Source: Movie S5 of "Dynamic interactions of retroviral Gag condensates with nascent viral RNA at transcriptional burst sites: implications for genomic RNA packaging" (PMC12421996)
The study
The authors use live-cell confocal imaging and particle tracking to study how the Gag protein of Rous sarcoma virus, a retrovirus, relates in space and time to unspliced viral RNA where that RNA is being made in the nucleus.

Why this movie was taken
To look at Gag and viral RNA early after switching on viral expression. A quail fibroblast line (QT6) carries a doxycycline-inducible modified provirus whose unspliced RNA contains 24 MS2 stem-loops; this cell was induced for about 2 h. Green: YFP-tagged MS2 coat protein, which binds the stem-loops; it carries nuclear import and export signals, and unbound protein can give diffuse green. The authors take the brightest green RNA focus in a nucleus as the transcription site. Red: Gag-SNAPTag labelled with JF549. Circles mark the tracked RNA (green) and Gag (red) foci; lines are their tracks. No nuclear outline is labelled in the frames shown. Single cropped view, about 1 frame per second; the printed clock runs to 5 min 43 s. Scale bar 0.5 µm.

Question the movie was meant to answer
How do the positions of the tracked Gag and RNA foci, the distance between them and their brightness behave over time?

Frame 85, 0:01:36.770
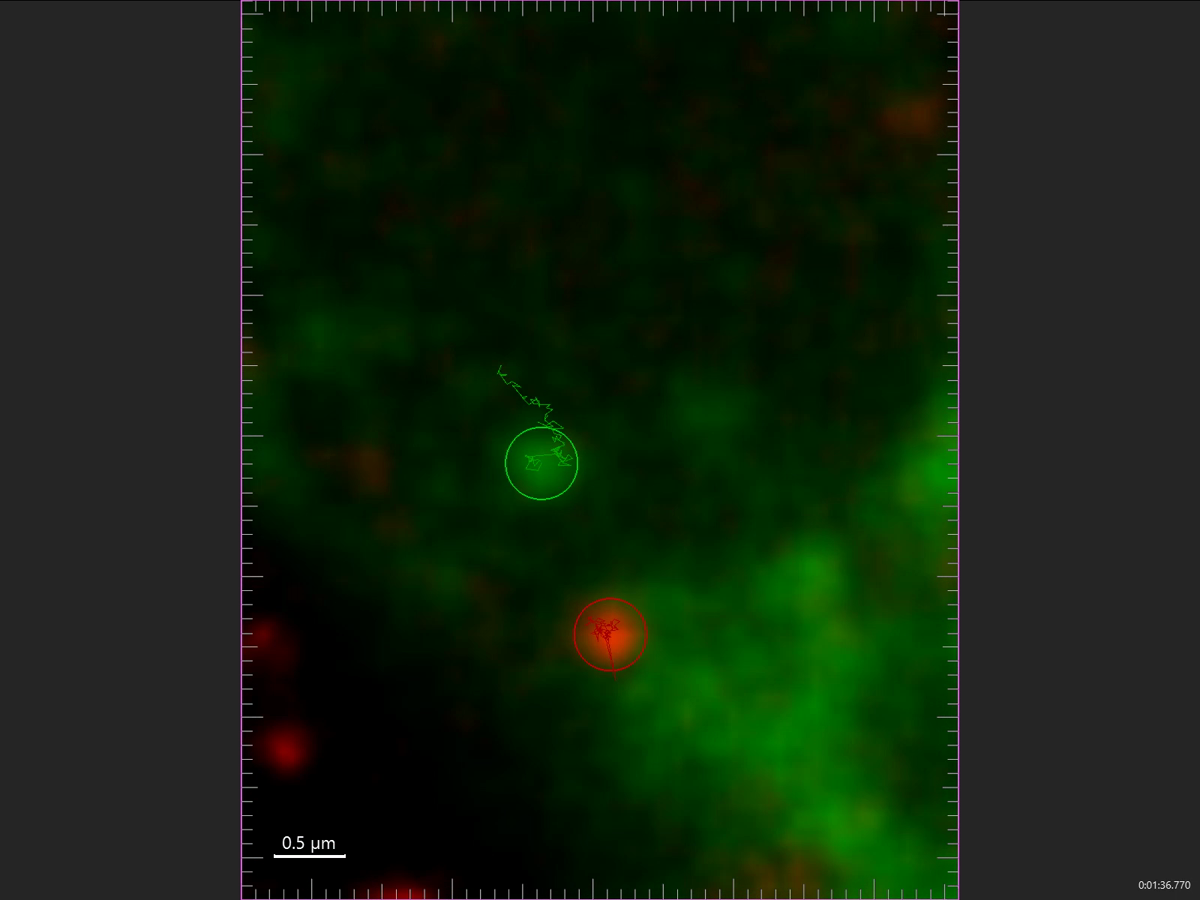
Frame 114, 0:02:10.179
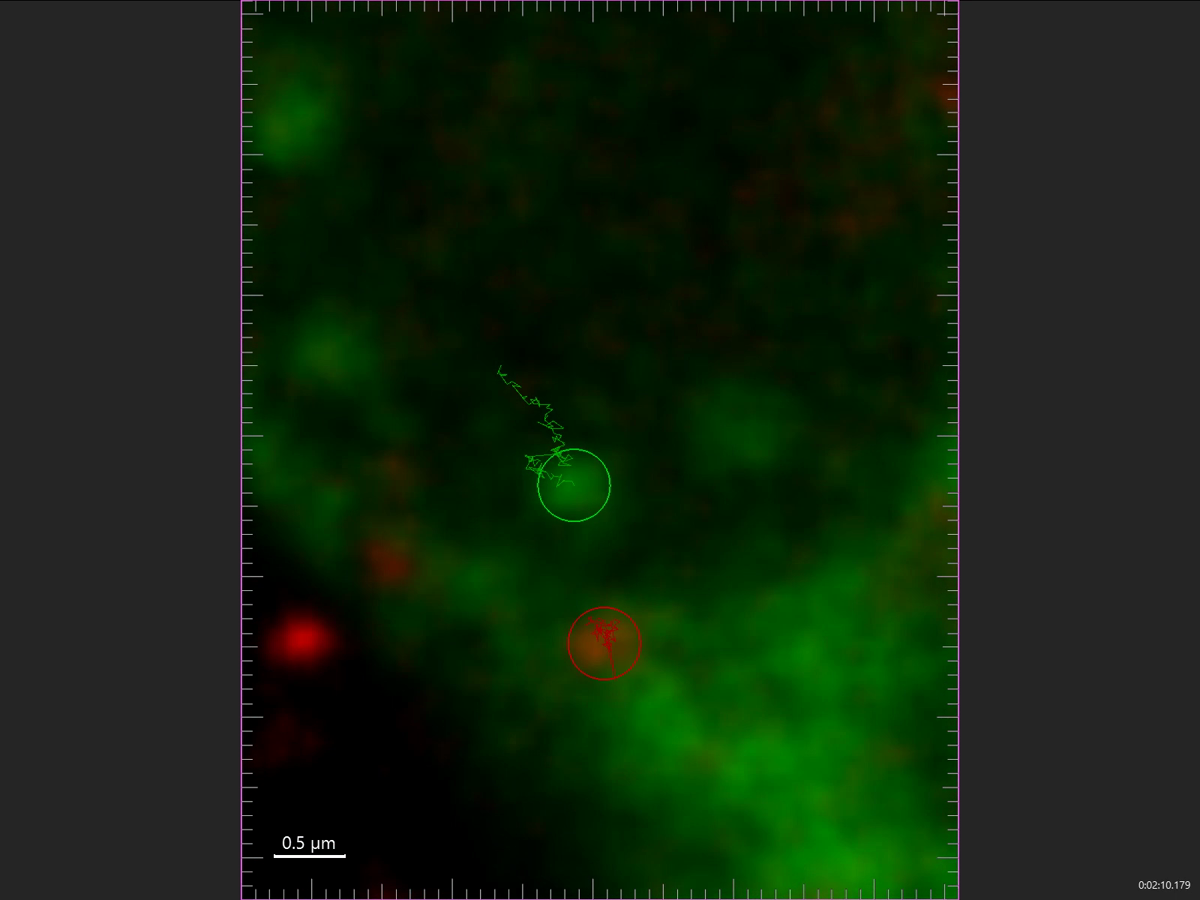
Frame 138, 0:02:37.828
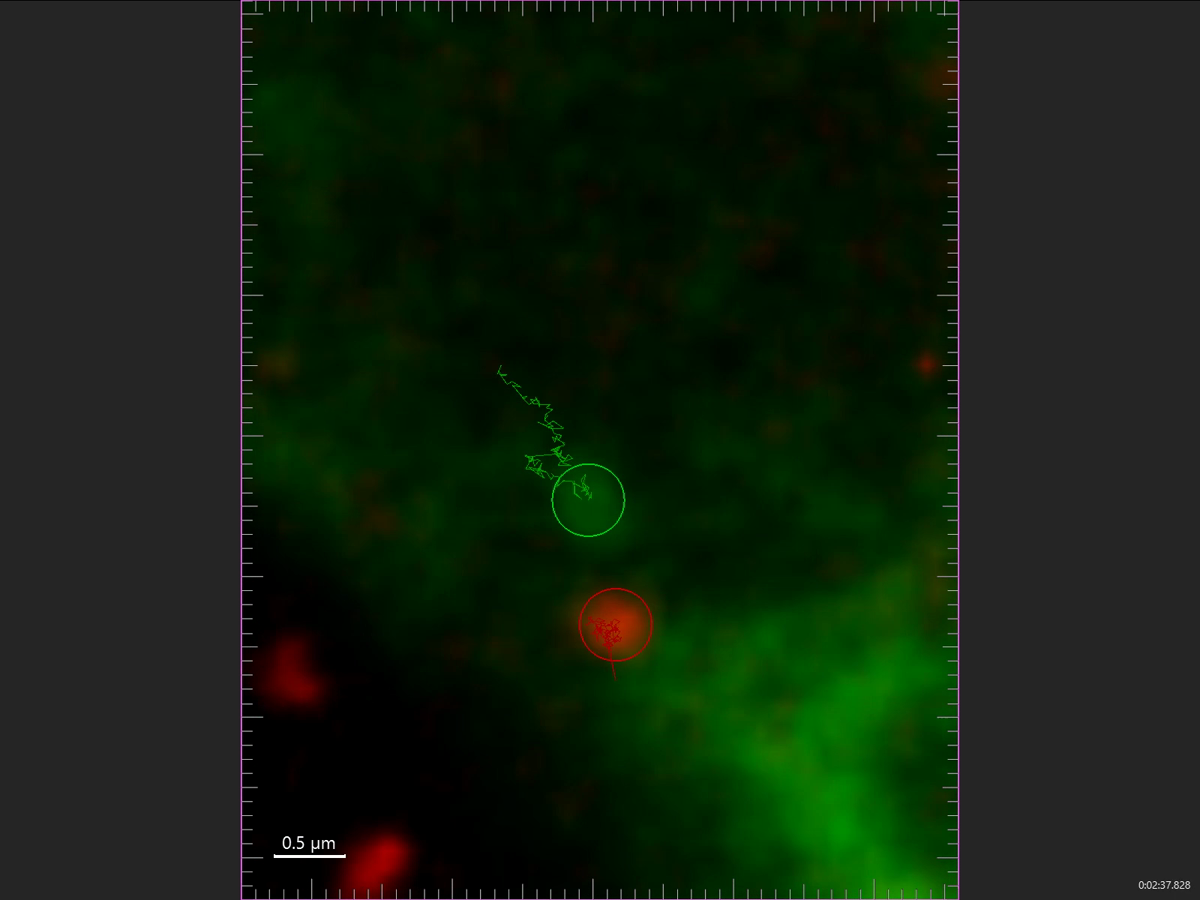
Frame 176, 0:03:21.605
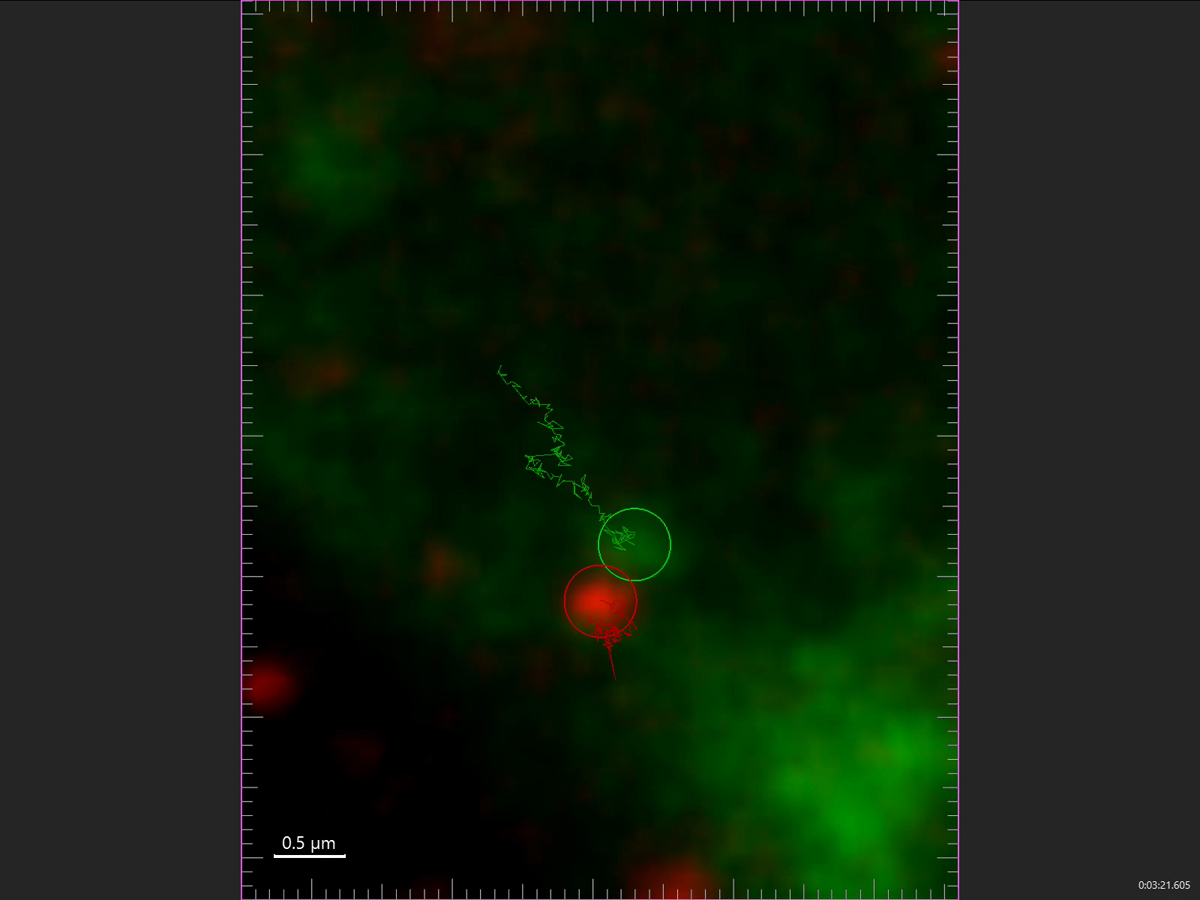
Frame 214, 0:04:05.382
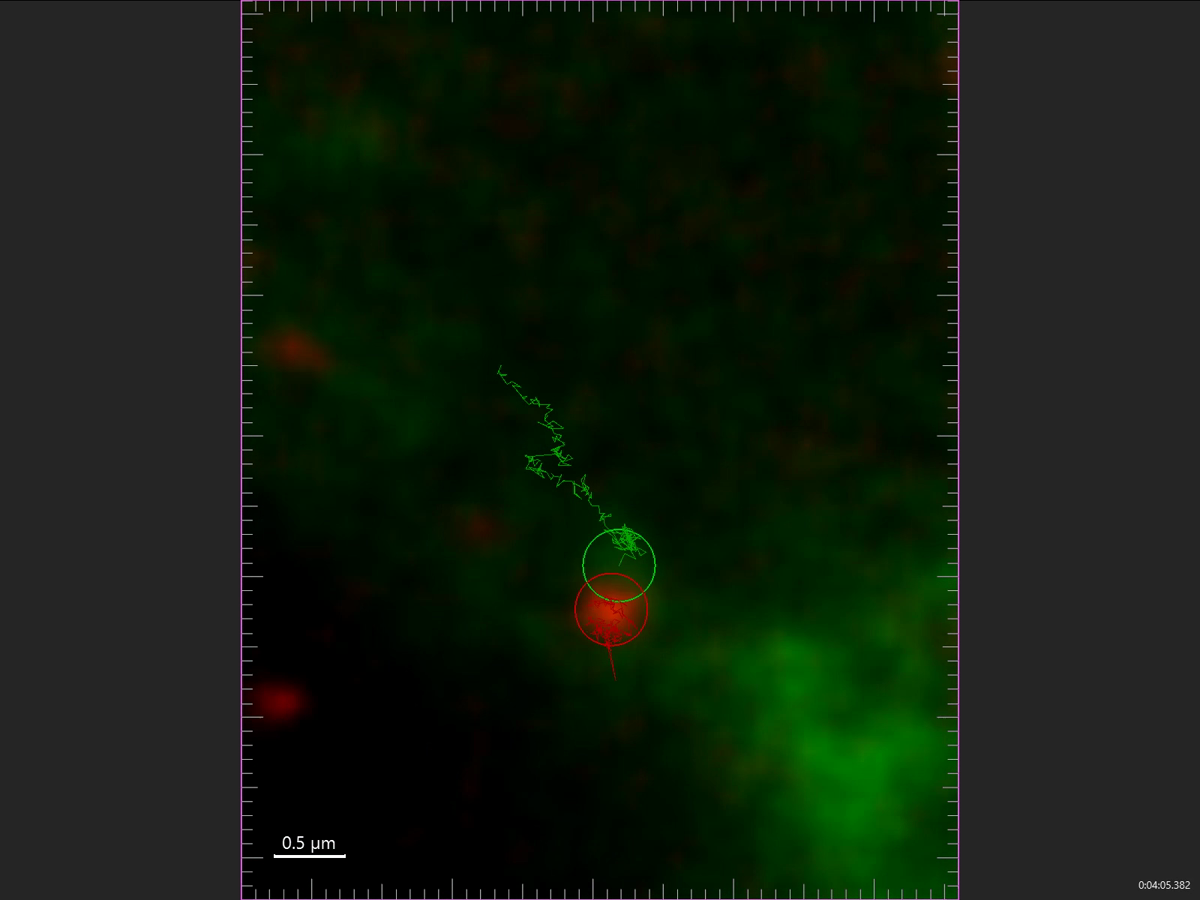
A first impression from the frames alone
The probable nuclear edge sweeps past a stationary Gag focus, which changes from outside to inside. Seen: Gag starts outside the dim area, lies on its rim around frames 111-138, and from about frame 176 lies at or just inside it, while hardly moving itself. Inference: if the rim is the nuclear envelope, Gag either came to lie in the nuclear volume or in an invagination, or the nucleus slid over or under Gag held in thin cytoplasm or at the membrane. Nuclear import is usually pictured as Gag moving through pores, not as an envelope moving past a held particle. The result decides whether the later proximity is nuclear at all.

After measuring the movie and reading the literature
The nucleus moved to Gag, not the reverse
In the one movie published as viral Gag protein travelling into the nucleus, Gag barely moves for most of the approach while the apparent edge of the nucleus and its viral RNA spot slide about 1.5 µm towards it, and one image plane cannot show whether Gag ended up inside.

First, what cannot be tested: the movie has one plane and no envelope marker, so it cannot show whether Gag ended inside the nucleus. It is also one event in one cell.

The paper says a retroviral Gag focus leaves the cytoplasm, enters the nucleus and meets the spot where viral RNA is made. The two do come together, but in the picture the nucleus does most of the moving. By frame 176 the RNA spot had moved about 1.5 µm and Gag about 0.2 µm (circles found in 299 of 299 frames). A second nuclear RNA spot moved with the first: their spacing went from 1.26 to 1.34 µm by frame 139 while the pair turned about 15 degrees. That is a moving, turning nucleus, not just a change of focus. The rim right of Gag moved about 1.9 µm by frame 161, following the RNA (r = 0.62) and not Gag (r = -0.06), though on only 7 independent steps.

Several measurements go against a simple story. The cell edge moved 0.47 µm by frame 114, then returned. Gag moved about 0.15 µm towards the RNA in frames 138-176. From about frame 230 Gag is no longer still: it drifts with the RNA, (0.25, 0.50) against (0.29, 0.48) µm. Their shorter movements are not coupled beyond chance, so attachment is not shown.

Gag reaching the rim is well supported. Inside is not: lenient thresholds put Gag 0.3-0.5 µm inside at frame 214, stricter ones on the edge or still outside, and early values wobble by up to 0.5 µm. The thin cell margin is as dim as the nucleus. In fixed cells about 60% of nuclear Gag foci lie at the DNA-stain edge, where such calls are hardest.

Of four other movies opened, one shows a similar event in reverse. In S6 the dye-marked nuclear edge moved about 1.6 µm, while Gag's position across that edge changed by about 0.15 µm; Gag also travelled about 1.9 µm along it (scale by eye). A bright cytoplasmic landmark stayed within about 0.3 µm, but the dye faded by a third or more, so focus change may contribute. S1 and S3 show no crossing; S8 cannot test it.

The paper's outlines show the shift, but the text read describes Gag as the traveller. Correcting for nuclear motion is long established. New is only that it matters for this event. Gag import in general is not disproved. Lamin- or Sun1-marked z-stacks would decide it.

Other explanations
1. Gag travels through a pore to the burst (paper's reading). For: a 0.15 µm step towards RNA in frames 138-176; green at Gag drops. Against: most closing is RNA motion. Active travel as main cause about 8%; short or passive import as the nucleus arrives remains possible.
2. Stage drift. For: cell edge moved 0.47 µm by frame 114. Against: it returned by 214-299 while RNA stayed displaced, and Gag stayed. About 2%.
3. Focus drift alone widening the section. For: single plane; foci change brightness. Against: two point-like foci move sideways together at nearly constant spacing. Sole cause about 4%; contributor likely.
4. Bleaching with a fixed threshold. Against: normalised every frame; three thresholds agree on net rim shift. Under 3%.
5. Cytoplasm thinning beside Gag. For: no sharp rim left of Gag late. Against as the main cause: RNA foci move too. About 40% as contributor to the 'inside' reading.

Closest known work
Nearest on the event: PMC12421996 (source, opened): same movie, read as Gag entering; does not separate nuclear from Gag motion.
Nearest on the principle: PMC535927 (TIKAL 2004, passages opened): cell movement overlays nuclear particle motion and is corrected by 4-D registration. No virus, no apparent import.
PMC7157774 (Maldonado 2020, passages opened): Gag-RNA complexes cross a Sun1-marked envelope outward; no moving nucleus meeting a still Gag in the passages read.
Left as new: only that this source of error applies to this published entry event, and probably to S6. Other searches (titles and openings only) found no closer report.

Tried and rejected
My RNA centroid track stuck to the drawn trail after about frame 150, so I used the authors' circles. The second focus was lost after about frame 200 and is used only to 139. First-crossing rim columns were upset by foci and overlays; scanning up from bright cytoplasm was stable. Gag-RNA step correlation was within the shuffled range after frame 171 (0.14, 0.01) and before (-0.01, -0.12), so no attachment is claimed. My first draft called the cell edge fixed; a check shows a transient 0.47 µm shift. S6: the 40-80 band failed around frames 251-301 (errors 7-21 px) and the 80-120 band at 201 (19 px); the 60-100 band was used. S6 scale bar was read by eye; script detection failed.

